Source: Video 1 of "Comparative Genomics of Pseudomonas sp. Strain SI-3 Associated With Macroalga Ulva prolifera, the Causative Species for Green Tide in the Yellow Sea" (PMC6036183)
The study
The authors work on the green macroalga Ulva prolifera, which forms large green tides in the Yellow Sea, China. They examine the alga by microscopy, culture bacteria from surface-sterilised thalli (ethanol plus bleach), and sequence the genome of one isolate to compare it with related strains.

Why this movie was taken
It is the direct look at intact cells in the thallus; a companion movie shows protoplasts (cells with the wall removed by enzymes). It is a single optical microscope view, labelled 600X, with no stain or fluorescent marker described, so the colours are those seen in the light microscope. The paper does not say whether this piece of thallus was sterilised before filming. The red arrows were added by the authors to point to example cells. Scale bar 10 µm. The printed clock runs from 16:53:32 to 16:54:39 on 2018-05-10, about 67 s. The black side bars are not part of the specimen.

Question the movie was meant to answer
Can bacteria be seen within the cells of the thallus or not, and what movement, if any, is visible there?

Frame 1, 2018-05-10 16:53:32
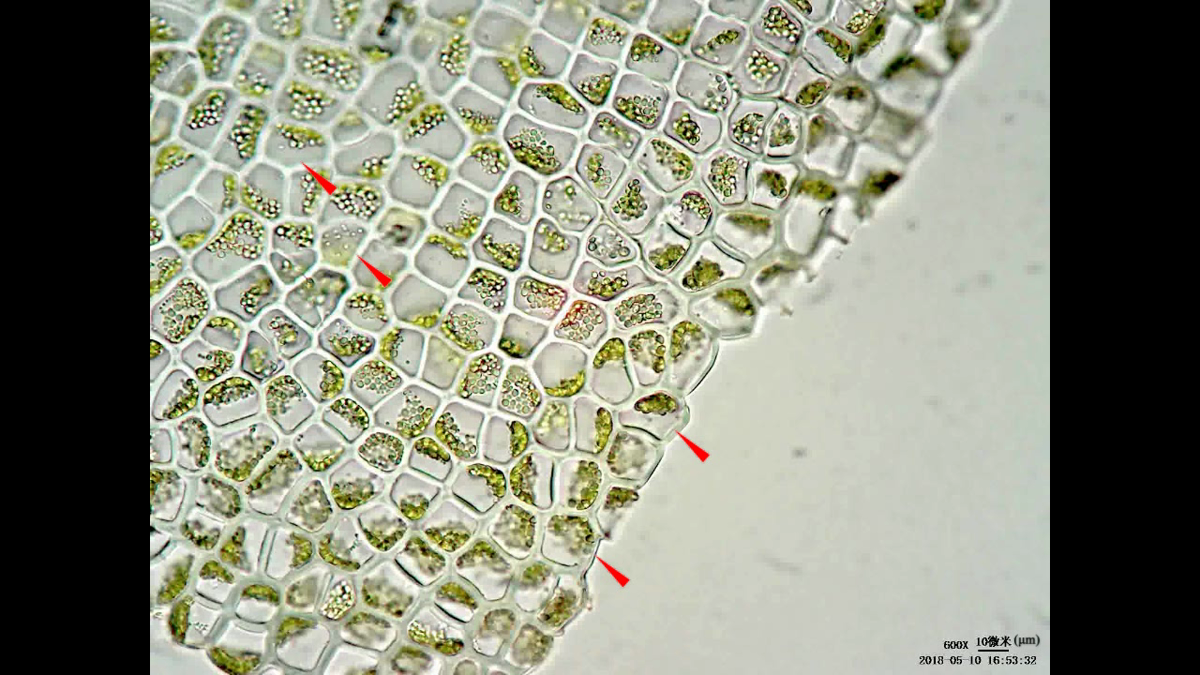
This is a sheet of *Ulva prolifera* thallus, whose walled cells are joined in a continuous pavement. In *Ulva*, each vegetative cell typically has one chloroplast with pyrenoids pressed against the wall, a thin layer of cytoplasm, and a large vacuole. Cellulose and the sulphated polysaccharide ulvan build the wall, which supports the cell and normally keeps surface bacteria outside, although *Ulva* depends on such bacteria for normal growth and form (PMC7289720).

Here the walls form an unbroken network around most cells, with some ragged outer walls at the thallus margin. Natural pigment shows the chloroplast gathered along one side or corner of many cells, leaving a clear space that is probably vacuole. Many cells are packed with round, refractile granules, spaced about 2 µm apart where they touch; these are most likely starch or lipid reserves, and their size and clustering on the chloroplast fit that better than bacteria. A few cells look pale and diffuse, perhaps stressed, dying or emptied.

Smaller specks of about 1 µm lie in some clear spaces: one in the upper arrowed interior cell and about a dozen in the pale arrowed cell. They are bacteria-sized, but could equally be small granules or debris. The movie asks whether such bodies move inside intact cells; motion alone must then be separated from Brownian jostling and cytoplasmic streaming, and this single frame shows neither.

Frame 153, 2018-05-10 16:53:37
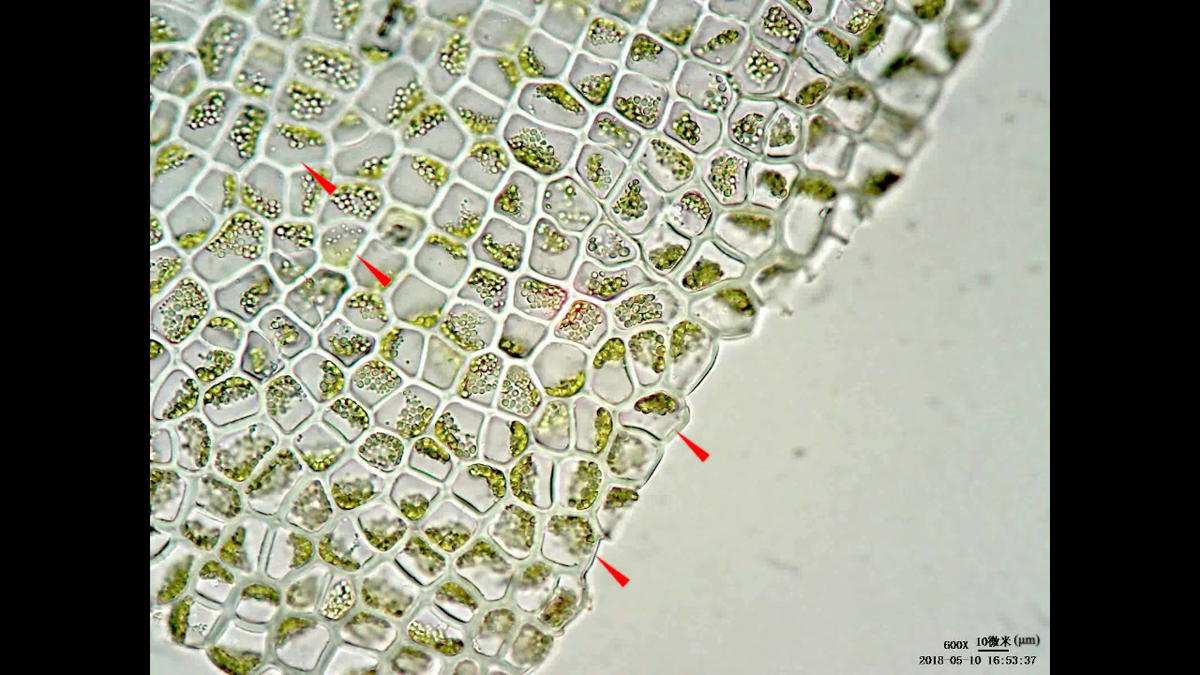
Over these six seconds the cells hold their internal layout. Chloroplasts stay against the same walls, and the larger refractile granules keep the same neighbours, including in the densely packed cells near the margin. This supports reading those granules as reserves held in or against the chloroplast, and it shows no bulk cytoplasmic streaming that carries them along.

Some specks in the clear spaces do move. In the upper arrowed interior cell, a lone speck wanders about 2.6 µm in small turns while the granules beside it stay within 0.1 µm. A dark speck in the upper arrowed marginal cell shifts 1.7 µm, and in the pale arrowed cell a few specks shift by 1–2 µm while others hardly stir. These are loose bodies in fluid, probably vacuolar sap, within closed outlines.

Their motion looks like Brownian wandering: a free 1 µm particle in water would wander about 3 µm in this time, whereas a fast-swimming bacterium could cross a cell in about a second. Nothing here is that fast or direct. A non-swimming bacterium and a small loose granule would move alike, so identity remains open.

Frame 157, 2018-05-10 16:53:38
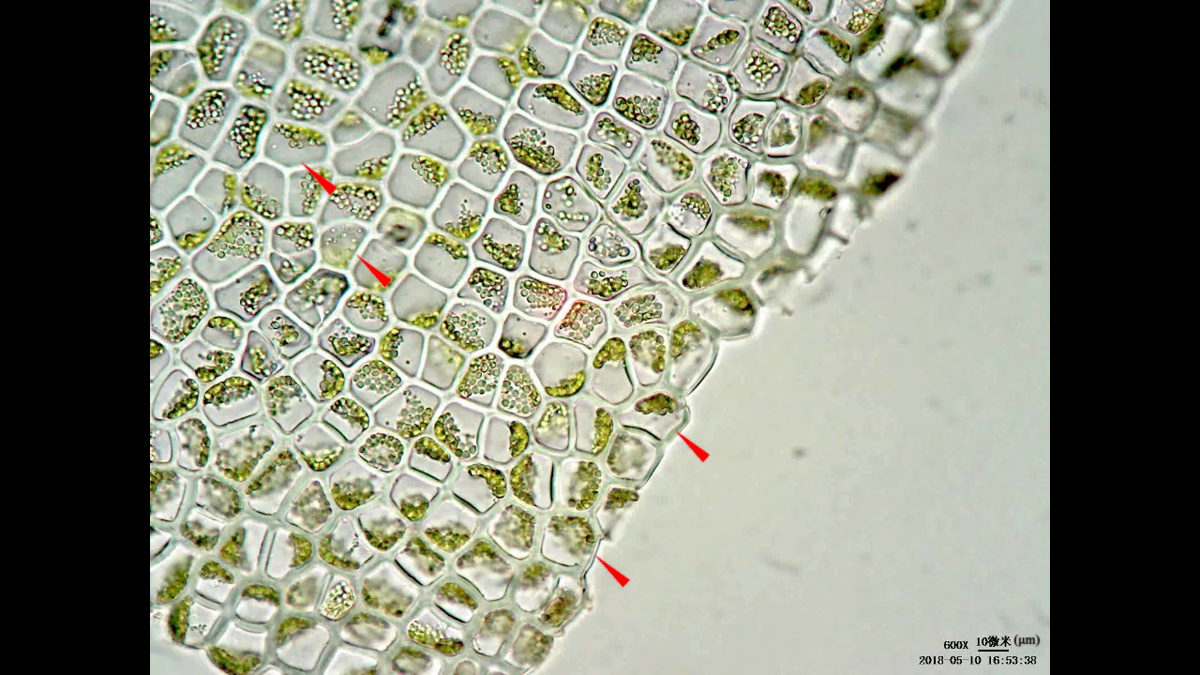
In this brief step, about a fifth of a second, the cells show no clear change in their organisation: each chloroplast keeps its wall and the granule clusters keep their places. Granules in many separate cells lose their bright centres together and become greyer discs with crisp rims, which points to a small focus shift rather than a cellular response. That lens-like behaviour shows they are denser optically than the surrounding fluid, which fits starch or lipid reserves without proving either.

In the arrowed pale cell, the fine specks keep nearly the same arrangement while some turn from bright to dark, so they too are refractile bodies passing through focus. A free 1 µm particle would diffuse only about half a micrometre in so short a time, so this step cannot test whether they are loose. Nothing here shows swimming or identifies bacteria.

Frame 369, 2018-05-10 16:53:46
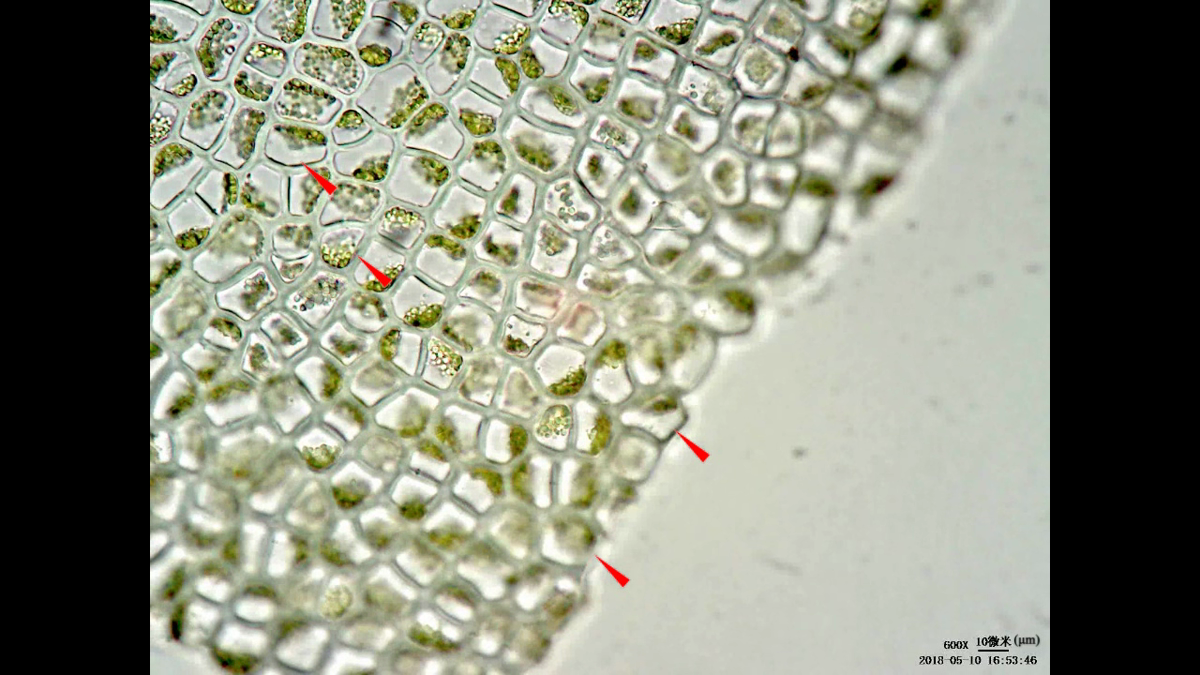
The cells keep their architecture through these eight seconds; what changes most is the depth being viewed, since walls and granules change contrast together across the sheet. This makes chloroplast placement three-dimensional. In the arrowed pale cell, a granule-packed chloroplast comes into view against one wall, and two other pale cells nearby likewise reveal granular contents, while some formerly crisp granule clusters blur. My suggestion that such pale cells were stressed or emptied was therefore probably wrong: their chloroplasts lay at another level.

About ten dark specks sharpen in the clear part of the arrowed pale cell as its chloroplast comes into view, then fade as focus moves on. They stay within that cell's outline and share roughly its depth, so they are probably inside it, perhaps in vacuolar sap. While focus is nearly steady, some of them jostle by roughly half a micrometre in a second and others hardly move. The lone speck in the upper arrowed interior cell, now dark, wanders more freely, about 1.4 µm in three seconds, beside granules that stay put. Both fit Brownian motion, freer in one cell than in the other. No speck shows a directed run, and bacterial identity remains unproven.

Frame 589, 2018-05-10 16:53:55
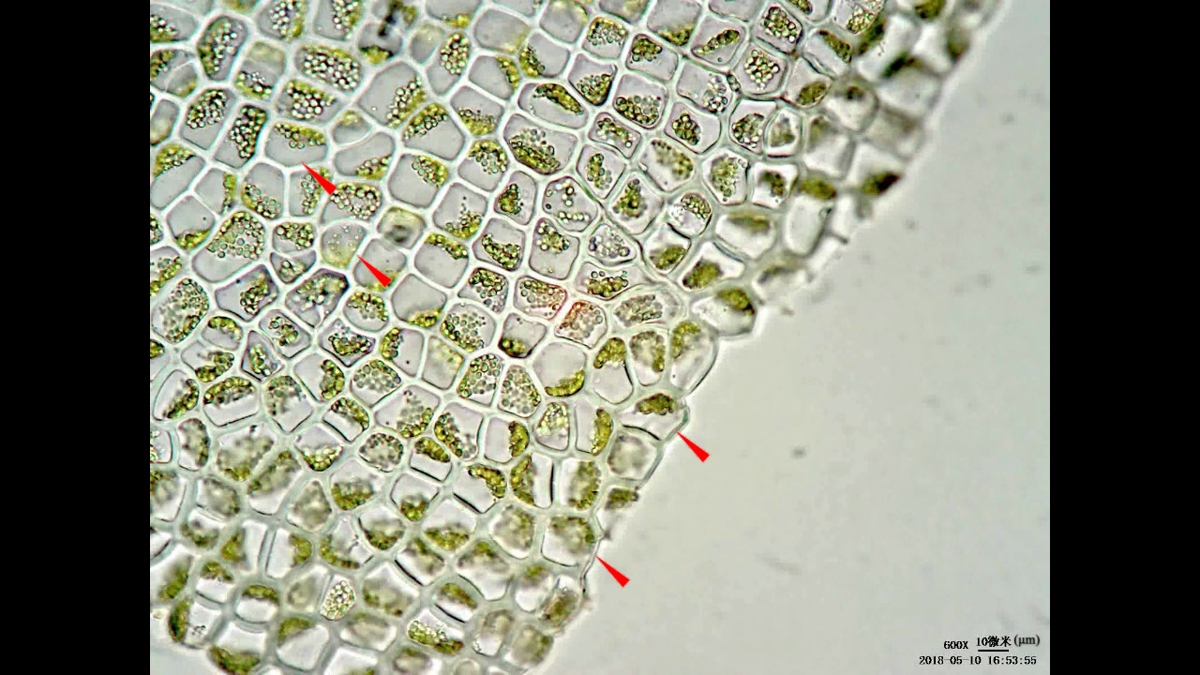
The cells again keep their organisation while the focal plane moves through them, mostly in the first half of this interval, and the new level reveals how much reserve material they hold. Many cells that looked half empty now show closely packed granules of about 2 µm, often forming a raft along the vacuole-facing edge of the chloroplast. Once in view, the rafts hold their packing for several seconds, as crowded or anchored bodies would, with no sign of streaming. Some granules extend beyond the obvious pigment. Green algae make starch inside the plastid, so these could be lipid droplets, although a thin, pale chloroplast edge could also enclose starch.

In the arrowed pale cell, the smaller specks stay visible and dark for several seconds, then turn faint and bright as its chloroplast blurs. Some shift by about a micrometre or less and none crosses the cell, so they look loosely suspended rather than swimming. In the upper arrowed interior cell, the lone speck keeps wandering back and forth near one wall by about 1 µm, turning from dark to bright as focus passes through it. Whether these bodies are bacteria remains unresolved.

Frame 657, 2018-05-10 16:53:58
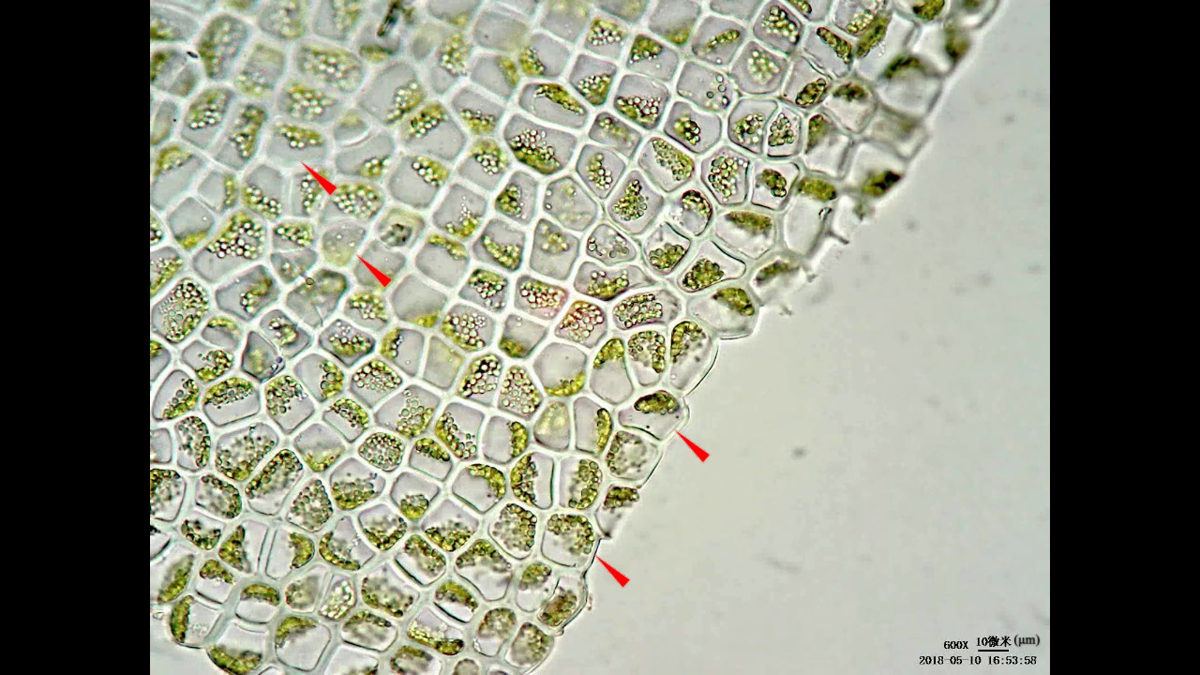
The cells keep their walls and chloroplast positions; the focal plane moves steadily toward the level of the marginal cells, so the sheet probably slopes or curves. Near the margin, cells that looked like smooth, greyish masses resolve into chloroplasts studded with granules, so reserves are not confined to the interior. Some outer walls there end as free, broken stubs, consistent with a cut or torn edge. Such opened cells could admit bacteria from the medium, making closed cells the better test of internal residence.

The upper arrowed marginal cell, whose wall looks closed, now offers such a test. Dark specks sharpen in its clear part, and one shifts about 1.6 µm in under two seconds beside a chloroplast that stays still, so it is loose in fluid; the size of the move still fits Brownian motion. In the pale arrowed cell, several specks glow bright and then weaken as focus leaves them.

Near that pale cell, a round body of about 2 µm sharpens while the cell contents beneath its outline blur, so it probably lies on the thallus surface, perhaps an epiphyte or debris. Overlap with a cell therefore cannot by itself prove that a body is inside.

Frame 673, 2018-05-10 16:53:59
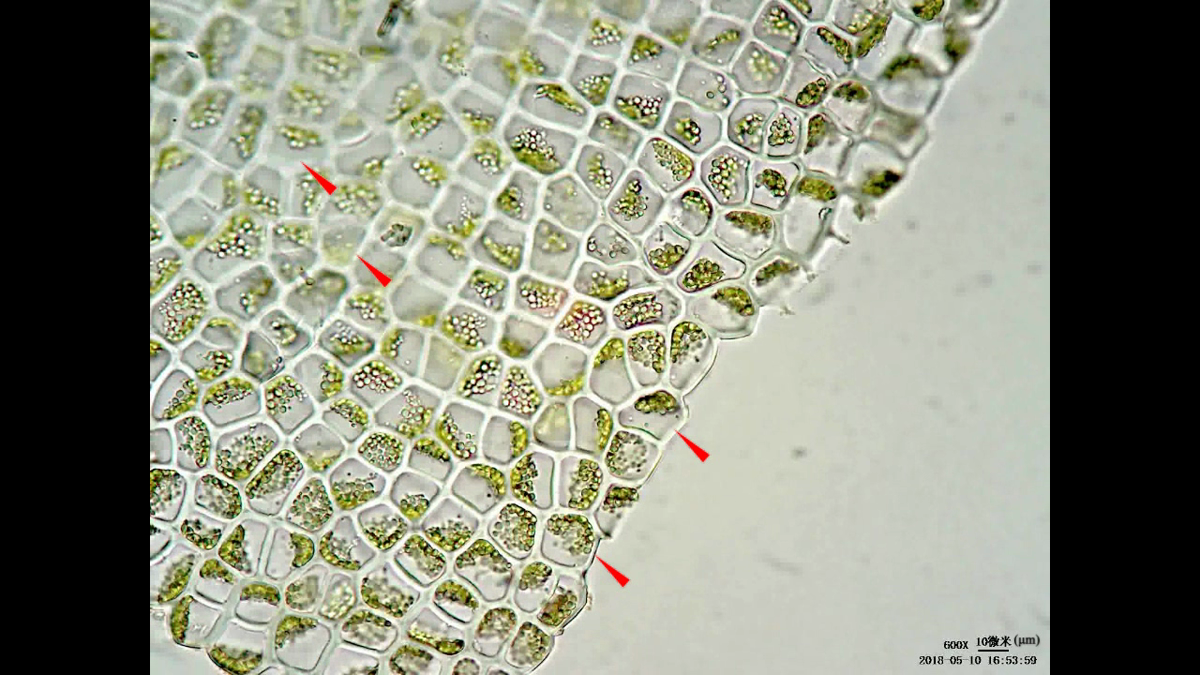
The cells show no visible reorganisation over this second: walls, chloroplasts and granule rafts keep their places while focus moves further toward the level of the marginal cells. The reserve granules in several interior cells brighten together and keep their neighbours, an optical change rather than a sign that the cells are making or mobilising reserves.

Small dark specks now stand out in the clear spaces of several closed interior cells. One beside a curved chloroplast stays within about half a micrometre of its former place. A free 1 µm particle would typically wander about twice that, so this speck may be held in the thin cytoplasm or against a wall, though one short interval cannot exclude a chance small step.

The pale arrowed interior cell has blurred, so its specks can no longer be tested. The arrowed marginal cells are sharper, with dark specks in the clear part of the upper one, but no swimming path can be followed.

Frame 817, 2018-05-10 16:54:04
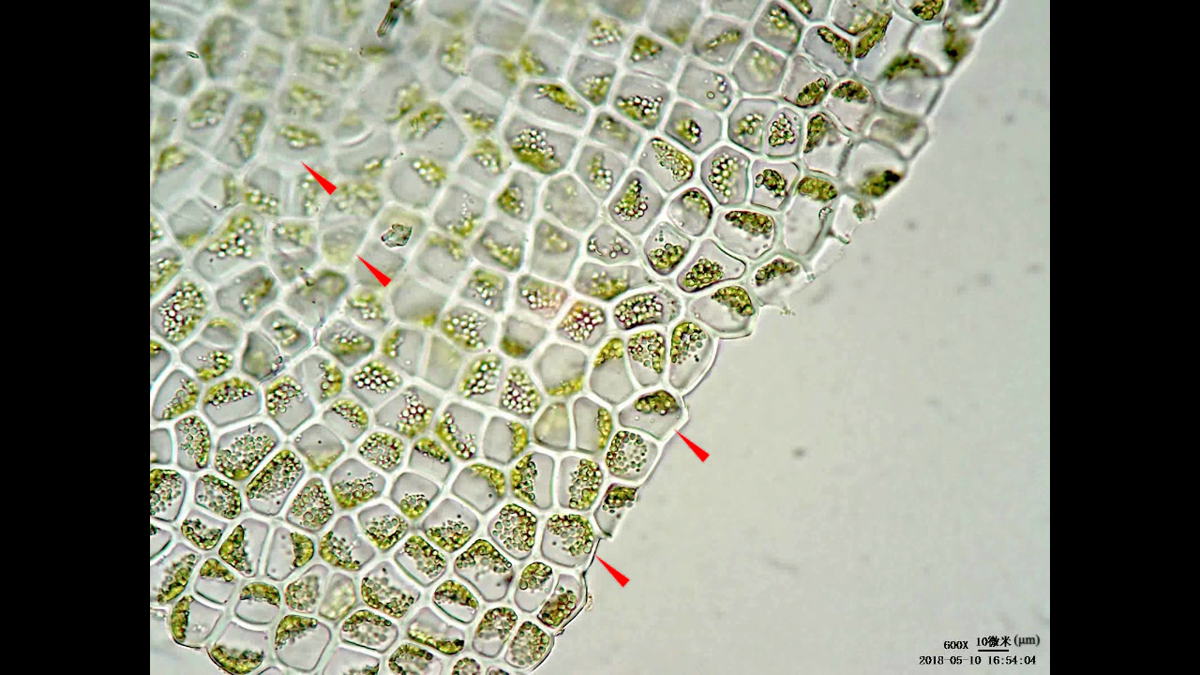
The cells hold their architecture for these five seconds while focus moves slightly and settles near the marginal level, so the speck beside the curved chloroplast gets a longer test. It stays within about half a micrometre of its starting place, whereas a free particle of that size in water would typically wander about 3 µm. This strengthens the case that it is held in cytoplasm or against a wall.

The upper arrowed marginal cell shows the opposite behaviour. Two specks in its clear part turn brighter as focus shifts, and each wanders some 2–3 µm, about 1 µm in any one second, while granules on the chloroplast beside them stay put. They are free in fluid, probably vacuolar sap, and their turning, undirected paths fit Brownian motion rather than swimming. Loose and held bodies therefore coexist in this tissue.

The cell just below looked like a diffuse mass with dark spots; it now resolves into crowded round granules that keep their packing. Dark spots can therefore be out-of-focus granules, probably reserves, so appearance alone cannot identify bacteria.

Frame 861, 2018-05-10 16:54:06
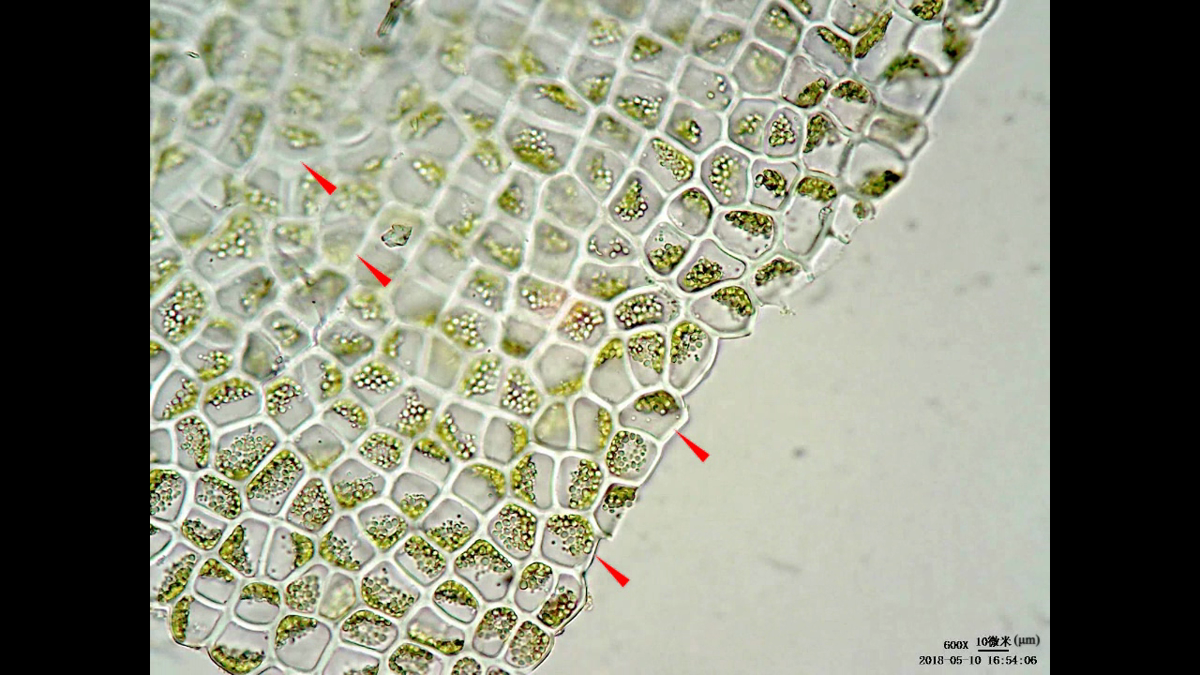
The cells stay quiet for these two seconds: chloroplasts keep to their walls and the granule rafts keep their packing. Focus shifts only slightly, so small bodies can be compared more fairly than during the focus sweep.

In one pale, closed interior cell, a lone dark speck in the clear part stays within about 0.3 µm of its place throughout. A free 1 µm particle in water would typically wander nearly 2 µm, so this one is probably held, perhaps in the thin cytoplasm above or below the vacuole, or stuck to a wall. A clear surrounding therefore does not mean a body is floating in sap.

The upper arrowed marginal cell gives the contrast: a bright speck there shifts about 1 µm in the same two seconds, so it is still loose. It makes no directed run. An immobile bacterium and a trapped granule would look alike, and so would a non-swimming bacterium and a loose granule, so neither behaviour settles identity.

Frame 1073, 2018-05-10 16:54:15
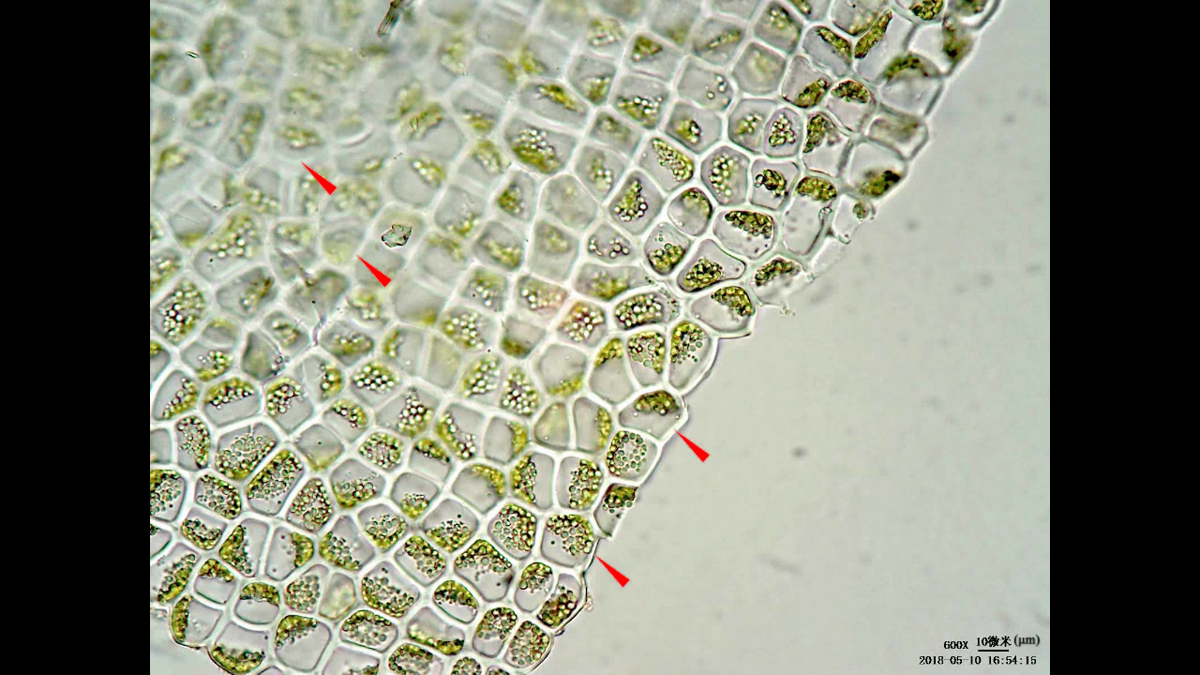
The cells stay structurally quiet for these nine seconds. Each chloroplast keeps its wall, the granule rafts keep their packing, and cell outlines neither shrink nor swell, so there is no sign of turgor loss. In other work, *Ulva* chloroplasts shift between the face and side walls over a daily rhythm, far too slowly to show here.

With focus nearly steady, loose and held specks separate clearly. In the upper arrowed marginal cell, one bright speck drifts irregularly some 3.5 µm across the clear part, and a second wanders within about 2 µm, while a granule on the chloroplast beside them does not move measurably. Successive steps point in nearly unrelated directions, and the spread grows at about half the rate expected of a free 1 µm sphere in water. That is Brownian motion in a slightly thicker or confined fluid, not swimming.

In the pale interior cell, the lone speck stays within about 0.6 µm, so it is probably held, and a dark speck in the lower arrowed marginal cell only trembles by a few tenths of a micrometre. The medium just outside the torn edge shows no moving bodies; its blurred dark spots stay fixed, probably dirt on glass or optics, so they are no evidence of bacteria outside.

